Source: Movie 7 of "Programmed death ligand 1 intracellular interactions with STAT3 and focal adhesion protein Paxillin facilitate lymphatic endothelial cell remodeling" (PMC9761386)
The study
The authors ask what a three-residue motif (TSS) in the cytoplasmic tail of PD-L1 does in lymphatic endothelial cells. They use the mouse SVEC4-10 line, stably expressing GFP-tagged wild-type PD-L1 or PD-L1 with TSS mutated to AAA (Pdl1CyMt), with or without inflammatory cytokines.

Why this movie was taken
It is one of eight live scratch-assay movies (vehicle, IFNα, TNFα, or both; two movies per condition). Movies 7 and 8 are the condition with both cytokines (in the scratch assay, IFNα 500 U/ml and TNFα 100 ng/ml). From the listing order this one is probably wild-type PD-L1, but no label in the frames confirms it. A confluent monolayer was scratched with a pipette tip, then changed to treatment medium containing SiR-actin (100 nM), a live F-actin probe. Single panel, greyscale, Cy5 channel: brighter means more probe signal. The dark vertical band is the scratch. 10× objective, one image every 10 min; no clock or scale bar in the frames. Bright round objects are not identified by the paper.

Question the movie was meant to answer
How do F-actin and cell position change over time around a scratch in cells treated with both cytokines?

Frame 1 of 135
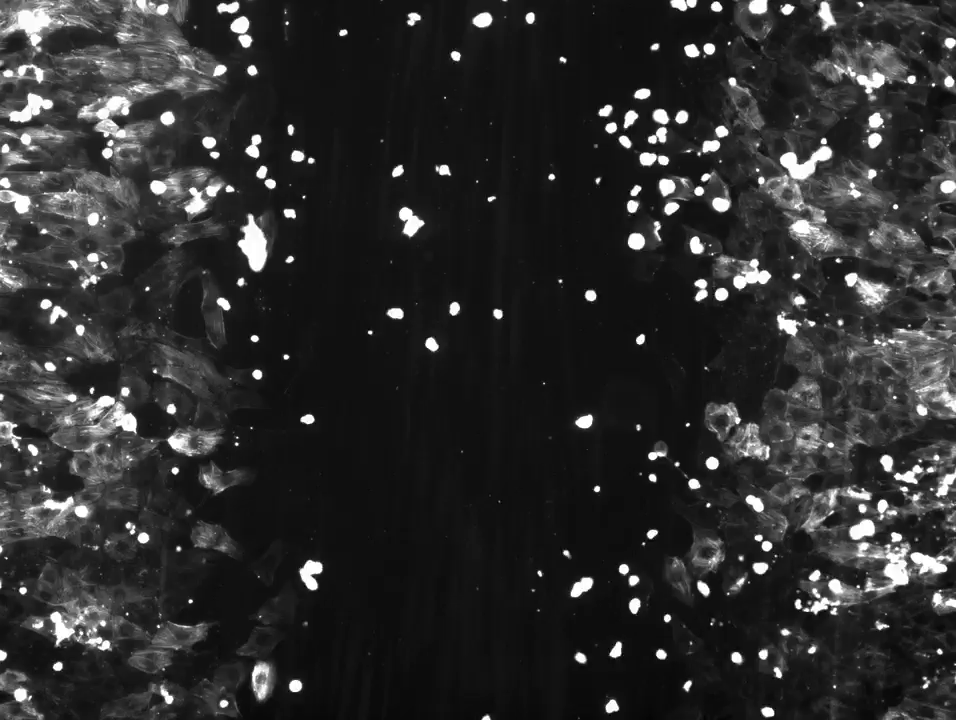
Two sheets of lymphatic endothelial cells face each other across a fresh wound, and neither has clearly begun to migrate. In an intact endothelium, junctions hold neighbours together, while cortical actin and stress fibres carry tension. Losing neighbours on one side normally prompts edge cells to push out Arp2/3-driven lamellipodia, grip the substrate and pull followers along. IFNα typically raises PD-L1, and TNFα can increase actomyosin contractility and loosen junctions or kill stressed cells; the experiment asks whether signalling through the PD-L1 tail alters actin and movement under both cytokines.

At this starting point, many cells behind the margins already carry parallel stress fibres, seen as fine SiR-actin streaks around dim nuclei, but F-actin signal varies greatly between neighbours. Some of that variation may be uneven probe loading, since SiR-actin enters live cells gradually. The margins are ragged, with a few partly isolated cells and no obvious broad lamellipodia, so the tip probably tore cells away unevenly. The gap holds no spread cells, only compact, intensely labelled bodies that also lie over the sheets. These are probably rounded, detached or dying cells and fragments; their saturated signal cannot be read as organised F-actin. Treatment has just begun, so this pattern probably reflects scratching and culture more than cytokines.

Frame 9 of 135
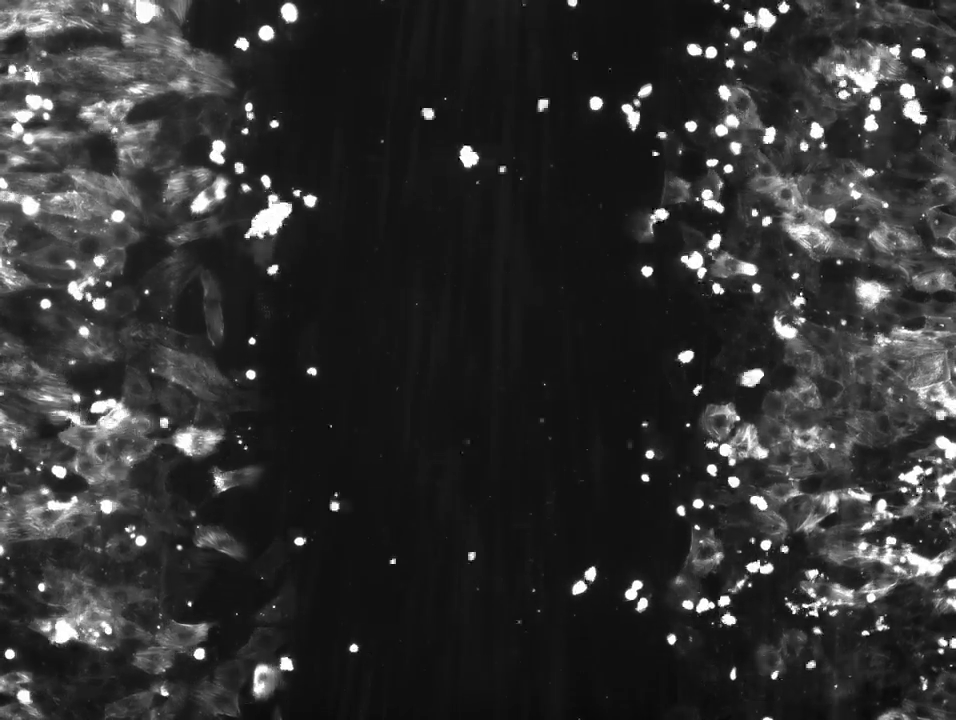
Over about 70 minutes, the edge cells start to respond to the lost contact by spreading, while the sheets behind them stay almost still. On the right margin, a few partly isolated cells flatten and present broader, dimly labelled fronts to the wound. On the left, a small edge cell that already points a tongue into the gap extends it farther and brightens at its rear, while the thin fibre trailing behind it fades. These fronts are probably early Arp2/3-driven protrusions gripping the bare substrate, and the fading fibre is probably a retraction fibre letting go, although fine lamellipodial actin is not resolved here. Advance is slight and uneven, so the gap remains open.

Behind the edge, cells keep their positions and parallel stress fibres, so the followers are not yet being visibly drawn forward. Slightly clearer F-actin in places could reflect continued SiR-actin loading as much as new polymerisation.

Most bright bodies in the gap change place between successive images, supporting the view that they are loose cells or debris rather than migrating endothelium; the large clump at the left margin turns but stays, as if tethered.

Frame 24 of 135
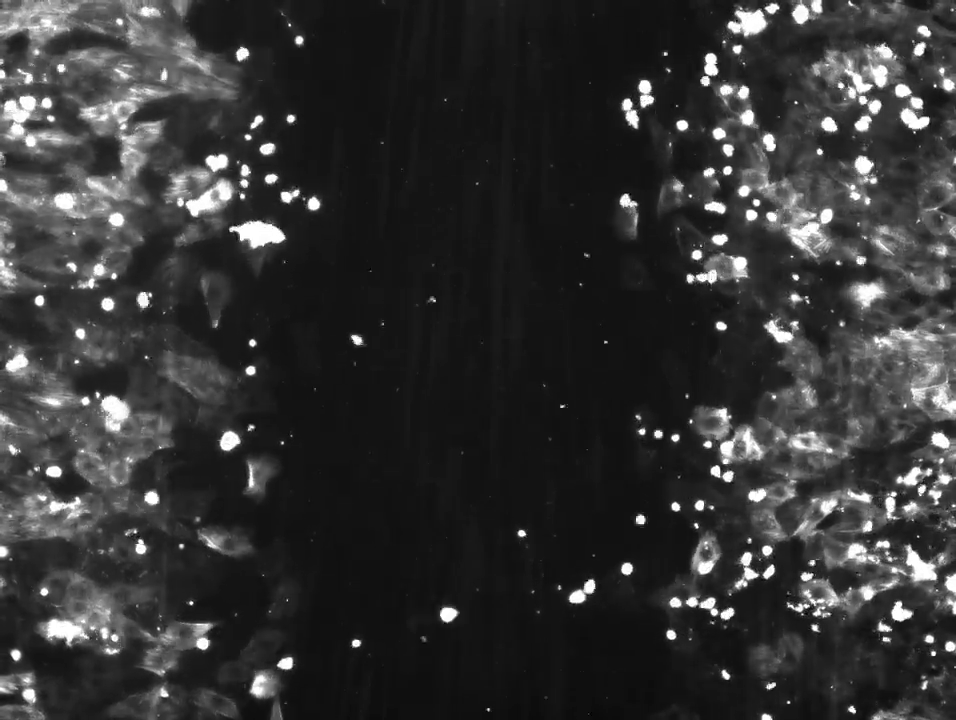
Over the next two hours, edge cells polarise and begin crawling individually, while the sheets behind them barely advance. On the left margin, the tongue-shaped cell shifts slightly into the wound and ends with a broad, dim side facing the gap and a dense F-actin band behind it, probably contractile actomyosin pulling up the rear. A nearby slender cell becomes a wedge with a fan at one end and a thin tail, but its axis runs along the wound, so polarity is not yet consistently aimed at closure. On the right, an isolated cell edges into the gap.

Other cells lose spread area. One flattened left-edge cell becomes compact and intensely labelled within the first hour and remains so, and a right-edge cell narrows as its label brightens. Contraction, weakened adhesion or early death could explain this; mitotic rounding is possible for the first, but no division is seen. Without an untreated comparison, none of this can be assigned to cytokines.

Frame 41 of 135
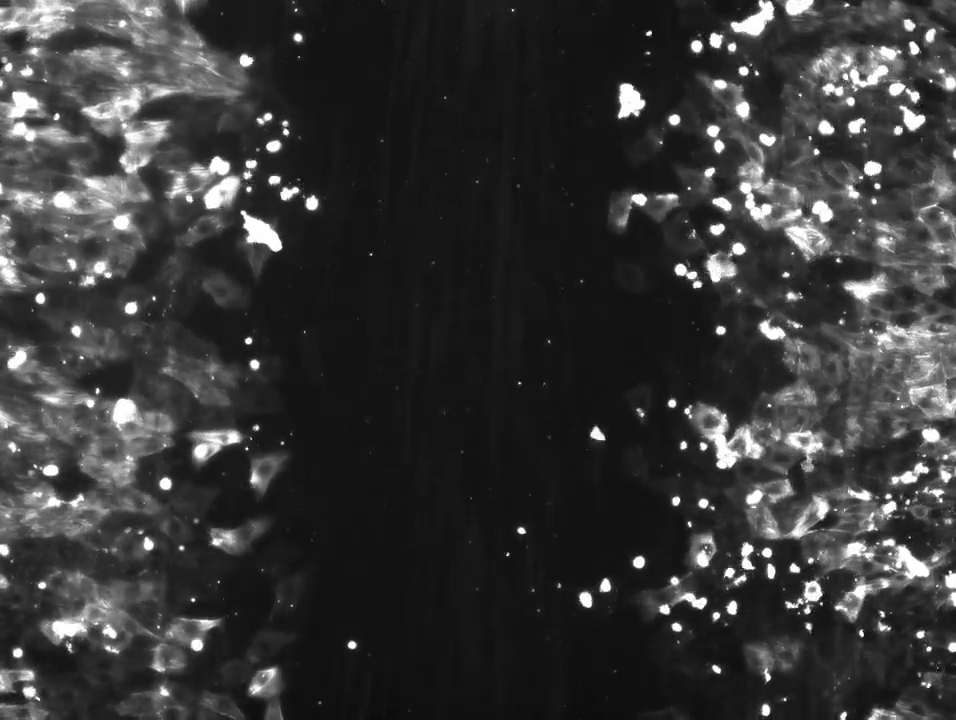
Over just over two hours, edge cells re-establish spread, polarised shapes, but they still crawl singly and the sheets do not visibly follow. On the left edge, a compact, intensely labelled cell stays rounded for the first half hour, then elongates and flattens into an angular, two-lobed shape with bright F-actin borders. If this is the rounded cell described earlier, recovery argues against death and favours reversible contraction or weak adhesion. No clean separation into two daughters is seen, but the two lobes mean that a division cannot be excluded at this magnification. Nearby, two cells widen their fronts toward the gap, probably lamellipodia working against rear contraction, while the former wedge pulls in its tail and rounds out, losing clear polarity.

On the right, one cell approaches the isolated leader until they appear to touch; a saturated body there prevents reading the bright contact as a junction. Another edge cell shrinks and brightens, so contraction and spreading coexist. Net advance remains small and the wound wide open.

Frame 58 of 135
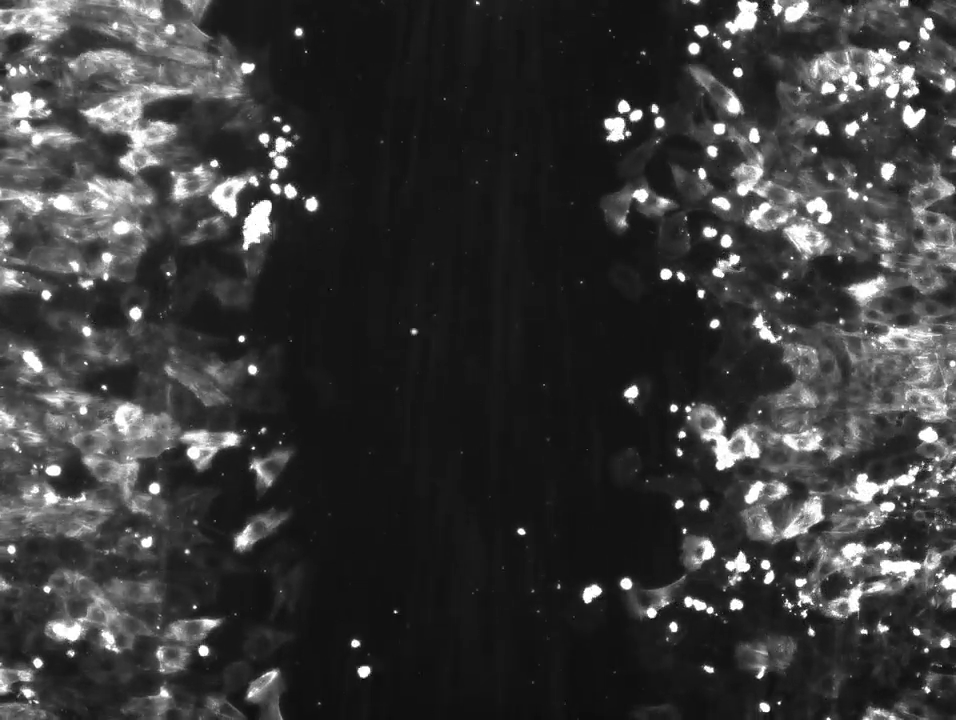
Over just over two hours, some edge cells complete recognisable crawling steps while one cell just behind the left margin abruptly lets go. On the left, one polarised cell pushes its front into the gap while its rear pulls forward, so the whole body moves by less than a cell length. This pairing probably reflects actin-driven protrusion, new adhesions and actomyosin-driven rear release. Its triangular neighbour widens its front but hardly moves, perhaps because its rear adhesions hold. The formerly rounded cell nearby stays angular with bright borders, supporting recovery rather than death.

About an hour and a half in, a dim cell with stress fibres behind the left margin draws in within roughly 20 minutes to a small body flecked with debris, and its place darkens. Tension in the fibres outlasting their adhesions would probably do this, although death is possible. The cell beside it keeps a broad, dim sheet spread on the vacated side.

On the right, the isolated leader broadens into a fan facing the wound. Lower on that margin, another cell spreads into a crescent with a concave, actin-rich edge, probably a contractile arc strung between adhesions.

Behind the edges, cells shift toward the wound by only a small fraction of their width, so migration remains individual and far too slow to close it.

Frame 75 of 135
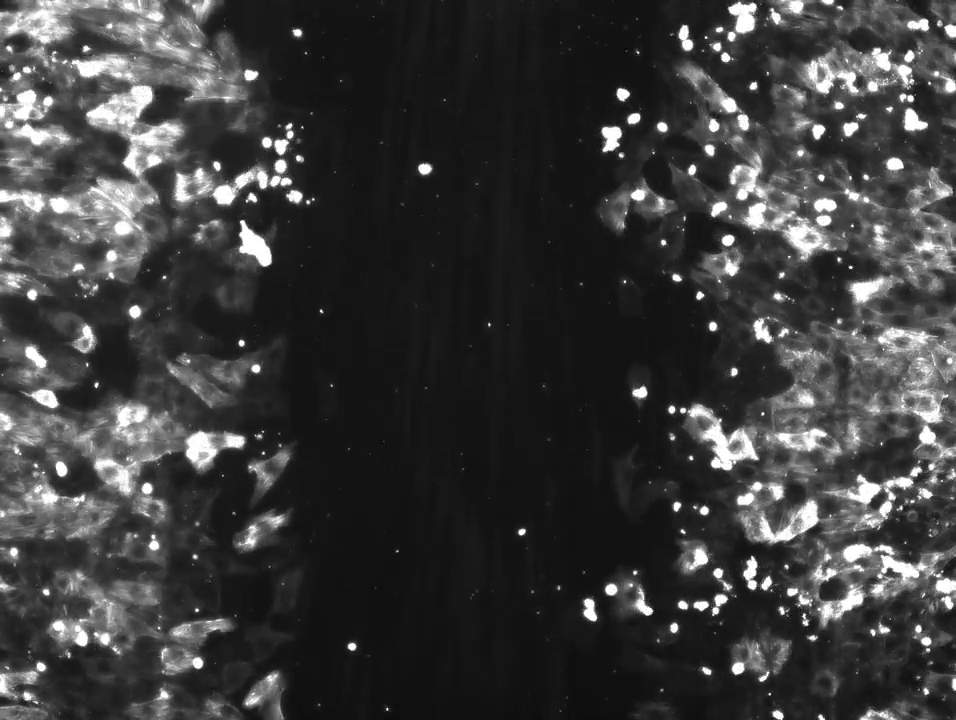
Over just over two hours, contraction and loss of adhesion outweigh crawling, and both sheets open behind their own edges, though one tear reseals. In the right sheet, a cell with stress fibres recoils within about 10 minutes of the start, leaving a dark hole bordered by its bright, spiky rim; within about 80 minutes the hole is covered again. So fast a recoil fits stored tension released when adhesions fail, and the recovery shows that cells here can still protrude. In TNFα-treated blood-vessel endothelium, gaps likewise open and reseal through Arp2/3-driven lamellipodia [PMC12454053], but this movie cannot assign the cause.

In the left sheet, a small gap between dim, spread cells enlarges about fourfold in the last hour, as two cells beside it become compact and intensely labelled. Actomyosin contraction pulling against weakened junctions or adhesions would probably do this; early death is the main alternative.

The angular left-edge cell swells into a bright, rounded body but keeps an arm stretched toward the wound, so it still adheres. On the right, the crescent cell loses its concave actin arc and shortens to an irregular body, as if one of its adhesions released. A faint, round cell ahead of the right margin elongates along the wound. The polarised left-edge pair hardly advances, so the wound stays open.

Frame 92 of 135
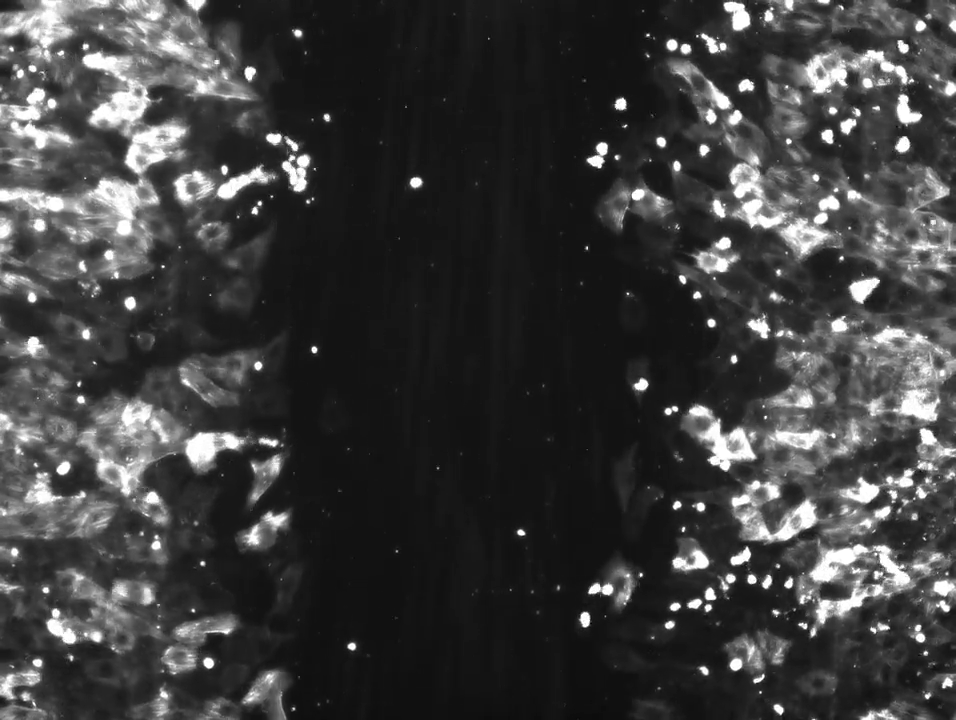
The left sheet sheds compact cells and then largely covers the space they leave. The two compact, intensely labelled cells beside the internal gap break into fragments or vanish from their places within the first 70 minutes or so. That sequence favours death or detachment over reversible contraction, though no death marker is present. Over the same time dim, flat cells occupy the area and the open gap shrinks by about half, probably because neighbours spread into it. A cell on the opposite rim then contracts to a small ring-shaped body, so an irregular cleft remains: loss and repair run side by side.

The tethered clump turns after about an hour and is gone in the next image, 10 minutes later, exposing a dim, spread edge cell. Its abrupt loss fits a loosely attached aggregate.

Actin remains active at the edges: a left-edge cell reaches a thin process toward the wound, and the stress fibres of another converge on a pointed tip, probably anchored by adhesions. On the right, an edge cell elongates along the wound. None of this produces coordinated advance, so the wound stays open.

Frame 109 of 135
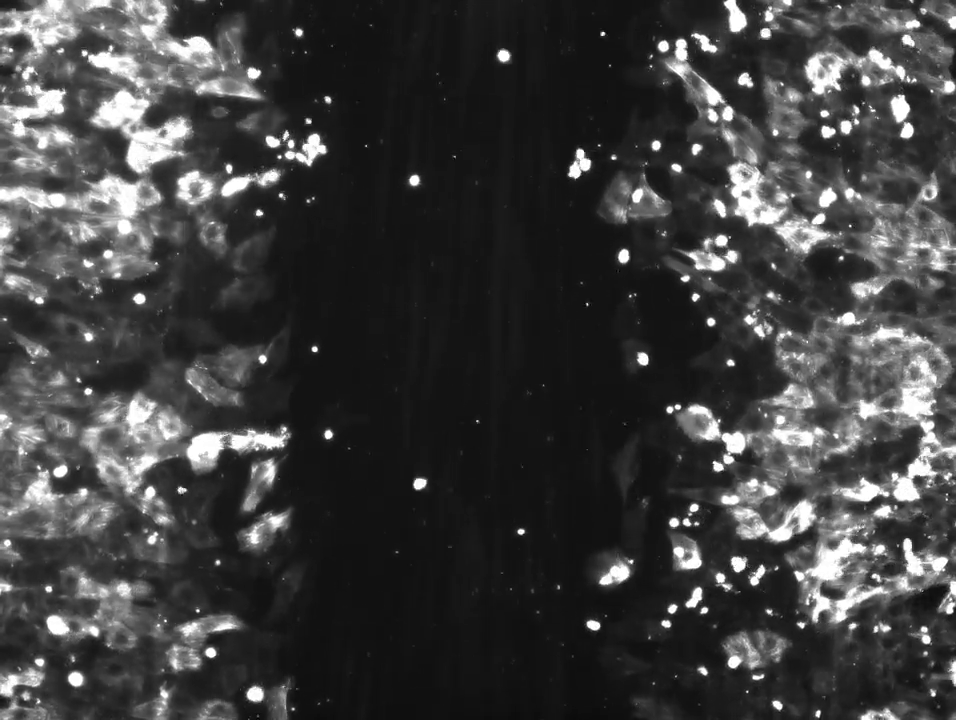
Contraction and detachment now take edge cells and cells within the sheet, while other cells spread and cover gaps. At the lower left margin, a broad edge cell draws in and brightens, then becomes a round body within the last 20 minutes, leaving a thin adherent strip that may be its residue or a neighbour. Far back in the right sheet, an angular cell holds its shape for over an hour, then collapses in about half an hour to a ring-shaped body on thin stalks. Excess actomyosin tension or failing adhesions could do this, as could apoptosis; fate and cytokine dependence remain unproven. Compaction is not always final: beside an older gap, an intensely labelled cell rounds up and later gives way to a dimmer, flat patch, probably respreading, though residue is possible. The lower right-edge cell changes from a body stretched along the wound into a dim, spread disc with bright bodies over it.

On the upper left, the long stress-fibre array collapses behind its pointed tip, leaving a short wedge. The tip stays put, supporting the earlier idea that it was anchored, so the fibres probably lost their hold or broke up at the rear. The cleft in the left sheet keeps filling.

The right-edge leader and its neighbour broaden into paired fans, showing that spreading still works. Neither travels far, and the wound stays open.

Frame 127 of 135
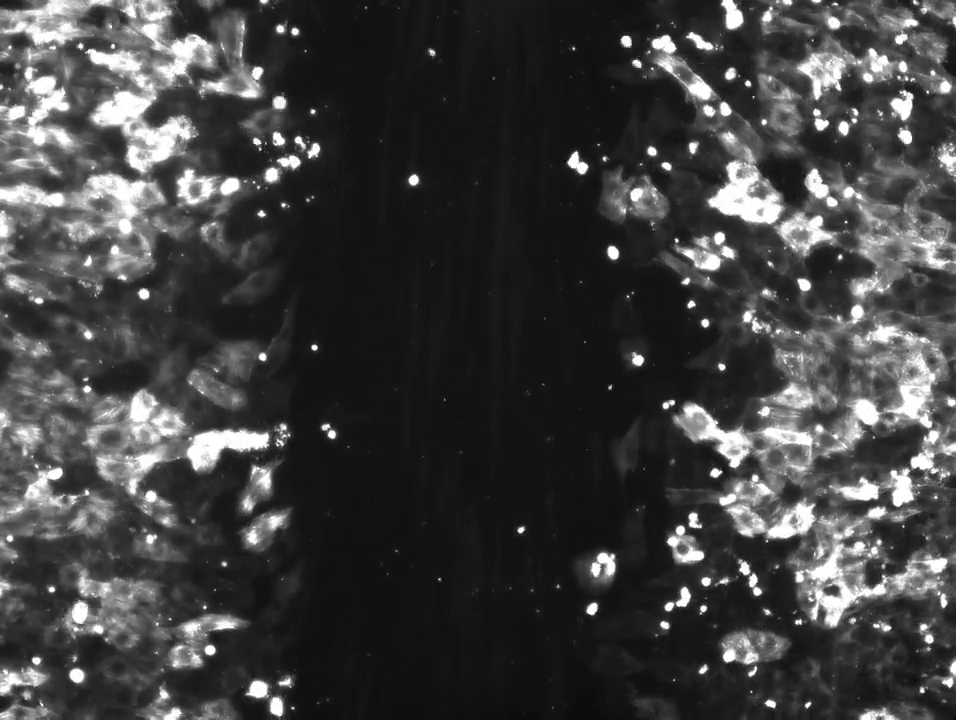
Local contraction opens another tear in the right sheet. Behind its upper margin, a cluster of cells becomes compact and intensely labelled, mostly in the first 40 minutes or so; nearly two hours in, a gap opens behind it between one image and the next, and an adjoining cell is left star-shaped. That order suggests actomyosin tension pulling cells in until junctions or substrate adhesions suddenly fail, although early death could also make them shrink. The saturated label shows compaction, not how much F-actin has formed. Farther back, the ring-shaped cell shrinks and is gone within the first hour or so, which favours death or detachment for that cell.

At the left margin, the bright elongated cell breaks into granules at its wound-facing tip. The lower strip holds for about two hours, then shortens within 10 minutes to a compact body, leaving its tip behind, so it was under tension rather than slack residue; contraction or simple elastic recoil would do this.

Other cells keep remodelling: dim left-edge cells lengthen, and the lower right-edge cell keeps a broad, faint body beside its bright bodies. The paired leaders become ragged and lose some spread without advancing, leaving the wound open.

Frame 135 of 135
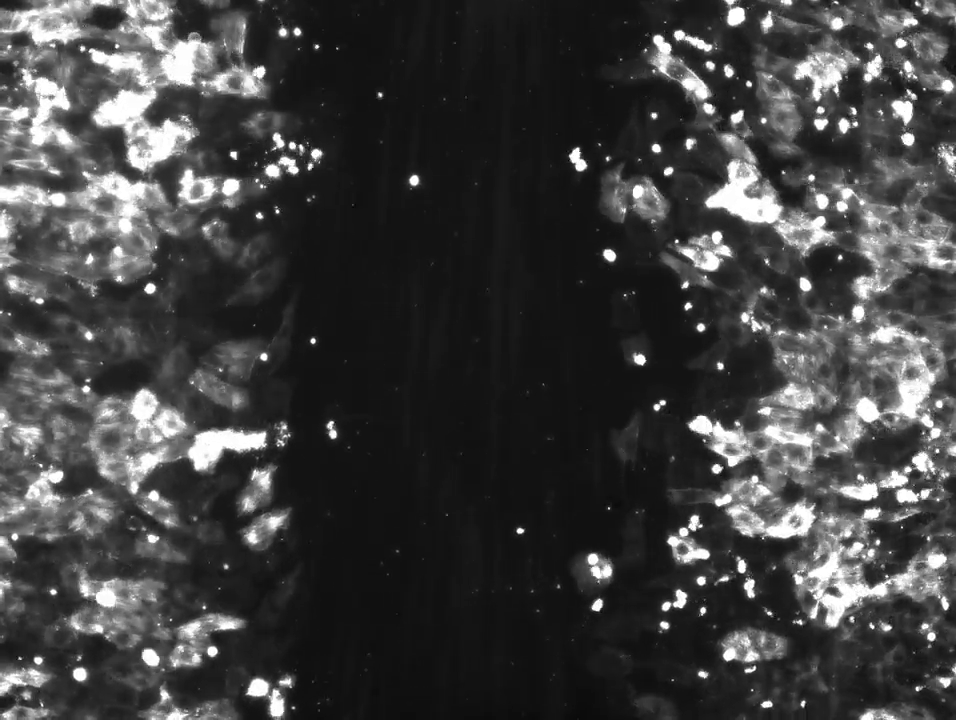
Contraction still takes edge cells as the movie ends, after about 18 hours, while the newest tear begins to close. On the right margin, an elongated edge cell holds for the first half hour, then draws its wound-facing end back toward the sheet and becomes a compact, intensely labelled body within about 20 minutes. Failing front adhesions under actomyosin tension would probably do this; early death remains possible. The compact cluster above it stays contracted, but the gap behind it shrinks to less than half its size, probably as neighbours spread into it, and the star-shaped cell keeps its hold.

At the lower left margin, the compact body, the shortened strip and the fragment left at its tip stay separate and do not respread. The paired leaders keep their ragged shape and place.

Individual cells could protrude and crawl throughout, and the sheets crept forward a little: cells just behind the right margin moved by roughly a quarter of their width over the whole movie, and those farther back by less. Repeated loss of adhesion at the edge and this weak following probably explain why the wound is only about 13% narrower than in the first hours. This movie alone cannot attribute that to the cytokines or the PD-L1 tail.

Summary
Lymphatic endothelial cells normally close a wound by protruding, gripping the substrate, and pulling followers through junctions. Here edge cells did the first two only locally, followers crept by a fraction of a cell width, and contraction or detachment offset the gains. About every fifth frame repeats the one before, so the 135 frames hold 109 images, or 18 h. Spreading began by 70 minutes; by about 3 h some cells were polarised. Individual crawling was clearest up to about 7.5 h, with steps shorter than a cell length. Gaps then opened within the sheets and often closed again: a right-sheet tear appeared near 8 h and was covered by about 9 h; a left-sheet gap enlarged from about 9 to 10 h as its neighbours compacted, and had largely filled by 14.5 h although those cells broke up or vanished by about 11 h; another right-sheet tear opened suddenly near 16 h and was partly closed at the end. From about 13.5 h, edge cells and cells within the sheet rounded up. Actomyosin tension exceeding adhesion probably explains much of this, with early death the main alternative. At 18 h the sheets still faced each other across a wide gap.

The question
The movie answers the descriptive question partly. The gap narrows by only about 13%, mostly from the right; cells behind that margin drift forward by roughly a quarter of their width, and less farther back (compare frames 9, 75 and 135). F-actin remodels from parallel stress fibres and dim fronts towards many compact, intensely labelled cells, alongside some persistent spread ones (frames 75, 109 and 135). SiR-actin signal rises unevenly, but probe loading, cell thickness and saturation prevent reading this as more F-actin. Neither the open wound nor the compaction can be credited to the cytokines. The two vehicle movies (1 and 2) also stay open, narrowing by about 35% and 12%, and their saturated area roughly doubles; the other two-cytokine movie (8) hardly narrows. With one field per movie, inferred genotypes and such spread between vehicle fields, any effect of cytokines or the PD-L1 tail needs replicates.

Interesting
1. Left-edge fronts stop near a common line along the wound (frames 75, 109 and 135), and faint streaks run along the gap. The tip may have stripped matrix or scored the plastic, so the substrate could limit closure. The alignment is fairly clear, its cause uncertain. Test with matrix staining, recoating, or a removable barrier instead of a scratch.

2. Neighbouring cells diverge: some compact while others stay spread (frames 109 and 135). Cells may differ in contractility, cytokine response or probe uptake. SiR-actin derives from jasplakinolide; in endothelial progenitors 100 nM jasplakinolide contracted cells by 24 h, and a 1 h exposure impaired adhesion and slowed scrape closure [PMC3511387]. The probe, used at the same concentration, could add to compaction in every condition, though its potency differs. Heterogeneity is certain, its source unknown. Test with live caspase and membrane markers, ROCK inhibition, probe titration and a probe-free wound.

3. Bright bodies sit on or in spread cells, including a right-hand leader (frames 109 and 135). The cells may be engulfing dead neighbours, or debris may simply stick. Confidence is low. Test with confocal z-stacks, a pH-sensitive corpse dye and annexin V blocking.

